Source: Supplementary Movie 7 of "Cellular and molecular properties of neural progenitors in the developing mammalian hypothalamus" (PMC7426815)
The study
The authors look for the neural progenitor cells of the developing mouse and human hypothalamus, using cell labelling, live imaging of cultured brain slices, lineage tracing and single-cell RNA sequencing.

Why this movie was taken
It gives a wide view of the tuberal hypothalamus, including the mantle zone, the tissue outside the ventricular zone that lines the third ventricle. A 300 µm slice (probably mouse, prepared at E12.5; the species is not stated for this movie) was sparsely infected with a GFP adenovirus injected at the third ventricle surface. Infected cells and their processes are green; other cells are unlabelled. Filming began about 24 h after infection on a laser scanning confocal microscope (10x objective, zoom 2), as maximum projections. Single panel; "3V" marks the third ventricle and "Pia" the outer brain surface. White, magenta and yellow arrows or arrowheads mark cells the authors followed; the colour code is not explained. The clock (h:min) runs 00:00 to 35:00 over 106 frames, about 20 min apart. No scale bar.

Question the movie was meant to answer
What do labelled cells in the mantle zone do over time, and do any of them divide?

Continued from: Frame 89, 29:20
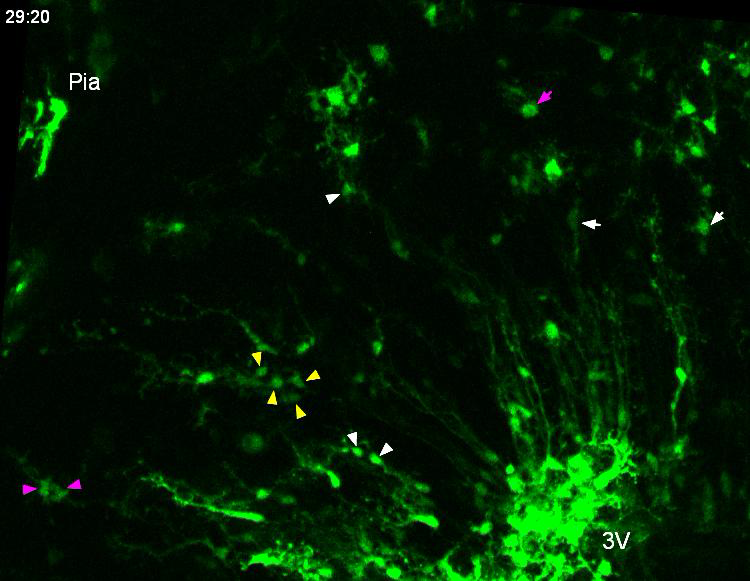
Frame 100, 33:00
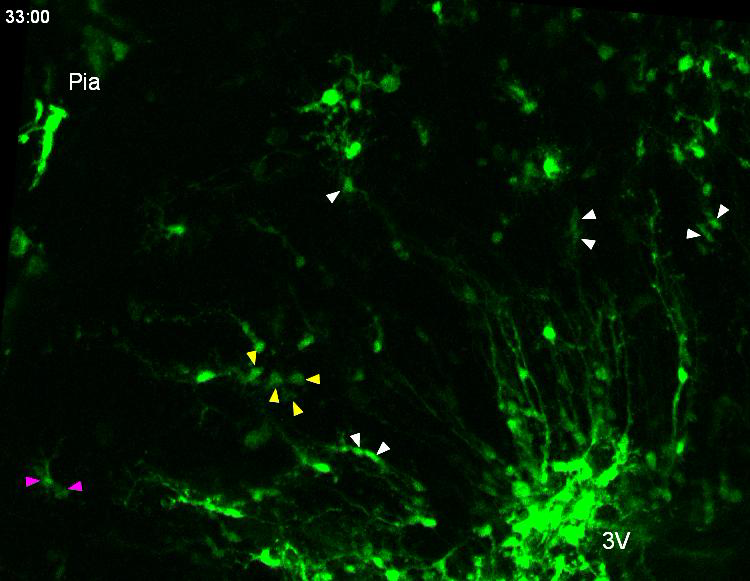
Three more mantle cells appear to divide within about 40 minutes, and the one just beyond the fibre fan settles my earlier doubt: its outward soma shift ended in mitosis and was not simply migration. It is still spindle-shaped, with a thin process toward the ventricle, at 30:00. It becomes a smooth sphere by 30:40 and is marked as two at 31:00, the daughters stacked along the radial axis. A faint fibre again runs toward the ventricle afterwards, so the daughter on that side probably kept or regrew it. Shift, rounding and split resemble mitotic somal translocation in cortical outer radial glia, although the dim daughters are barely separable.

The other white-arrowed cell rounds by 30:00, is marked as two from 30:20, and its daughters then become slender. The magenta-arrowed cell swells into a round body at 30:20 and stretches into a line at 30:40. That rounding favours division, but a faint neighbour already lay beside it, so which bodies are daughters is uncertain.

The migrating young cell on the lower fan jumps outward again at 29:40, leaving a small bulb behind, probably the end of its trailing process. The bright progenitor's daughters stretch into a line by 33:00, probably regrowing processes after mitosis.

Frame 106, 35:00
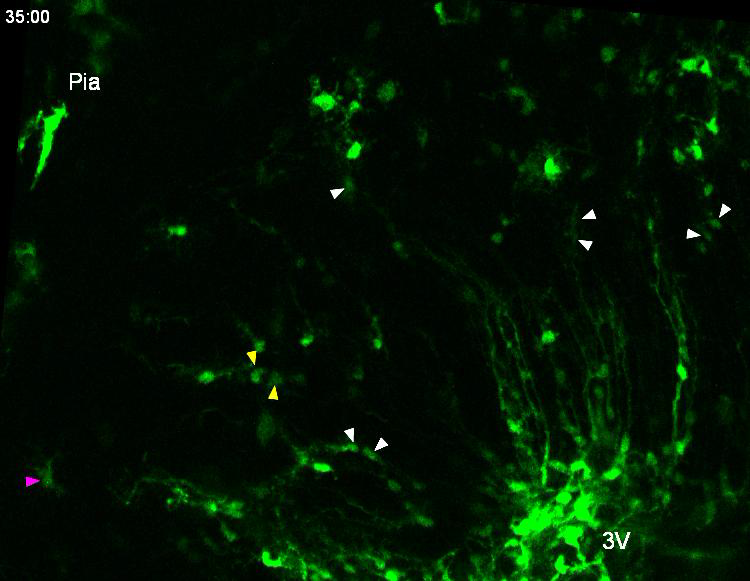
Mantle cell division pauses over the last two hours, with no new rounding and splitting, while recent daughters move into their post-mitotic behaviour. The bright progenitor's daughters, nearly continuous along their fibre at 33:00, resolve into two slimmer bodies with a dim gap by 35:00. Modest separation along the fibre is more likely than renewed division. The pair beyond the fibre fan stays radially aligned but very faint. The authors stop marking two yellow daughters and one magenta daughter. Because GFP fades broadly, lost visibility is likelier than death, though neither fate can be read.

The amoeboid cell is smooth and oval until 34:00, then regrows short points by 35:00. In the outer mantle, a bright cell becomes compact and spiky as the lacy arbor around it breaks into patches, perhaps through retraction or damage.

Altogether, the movie supports dividing progenitors displaced into the hypothalamic mantle, at least one resembling cortical outer radial glia. Without identity markers, whether their daughters become neurons stays open.

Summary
The hypothalamus builds outward: ventricular-zone radial glia and their daughters supply the mantle with cells that migrate and, mostly, become neurons. Here GFP-labelled radial processes persist through 35:00 while mantle cells migrate, remodel, die and apparently divide.

Mantle cells first appear to divide at 01:20, 02:40 and 03:00 (the last unmarked), then at 08:20 (weak), 12:20, 21:20 and 24:40, with that last pair clearly apart by 27:00. A bright progenitor on the lower fibre fan slides its soma inward (09:20–12:40), loses sight of its ventricle-directed process (20:20–21:40), moves outward along its pia-directed process (24:20–25:20), and is two bodies by 27:20, separated by 28:00. Three more apparent divisions follow between 30:20 and 31:00. Each cell typically rounds up and splits within about an hour, as expected of mitosis and cytokinesis, and most sisters stay close for hours.

Young cells move outward in bursts separated by rests. One jumps at 02:20–03:00; another advances at 04:40–06:40 and 08:00–09:20, rests for about 12 hours, and jumps again at 21:20–22:00 and 29:40. This fits saltatory migration. A neuron-like cell beads and fragments between 13:20 and 17:40, probably dying. An amoeboid cell beside the ventricular zone alternates between probing and retraction, crossing the fibres at 23:20–24:40.

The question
The movie answers the question partly: some mantle cells very probably divide, while others migrate, remodel or degenerate. The best evidence is the bright progenitor (24:00–28:00), which translocates, rounds and leaves two separated bodies. The 01:00–02:00, 11:40–12:40, 20:40–21:40 and 24:00–27:00 sequences also support division away from the ventricle. The 02:40, 03:00 and 08:20 pairs are weaker because they are dim, and the magenta pair at 30:40 because a neighbour lay beside it, although its mother rounds first. Without a chromosome label, mitosis is inferred from shape. The movie cannot give a division rate, because the followed cells were selected, at least one likely division was unmarked, and GFP fades. Progenitor type and daughter fate also remain unknown.

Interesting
1. Two progenitors shift their somata outward before splitting (24:20–25:40 and 28:00–31:00). This may be mitotic somal translocation, which in cortical outer radial glia depends on myosin II and ROCK [PMC6710321]. The first cell had lost its visible ventricle-directed process hours earlier, as expected of a detached radial glial cell. Confidence is moderate for the first and lower for the dim second. Imaging H2B and membrane reporters with and without a myosin II or ROCK inhibitor, then staining for SOX2 and HOPX, would test mechanism and identity.

2. The amoeboid cell reshapes within 20 minutes and forms ring-edged cavities (10:20–10:40). It may be a microglial precursor or macrophage sampling the progenitor niche; microglia enter the mouse tuberal hypothalamus by E11.5 and those beside the third ventricle are the more amoeboid [PMC7201702]. Its motility is clear, but its identity and phagocytosis are guesses. A Cx3cr1 reporter, IBA1 staining and labelled debris would test this.

3. A neuron-like cell beads, fragments and disappears between 13:20 and 20:20 without a labelled phagocyte arriving. This could be developmental death or slice or viral stress. Degeneration is likely, but its cause is open. Calcium and caspase reporters, lower viral doses and comparison with fixed, uncultured tissue would help separate these.

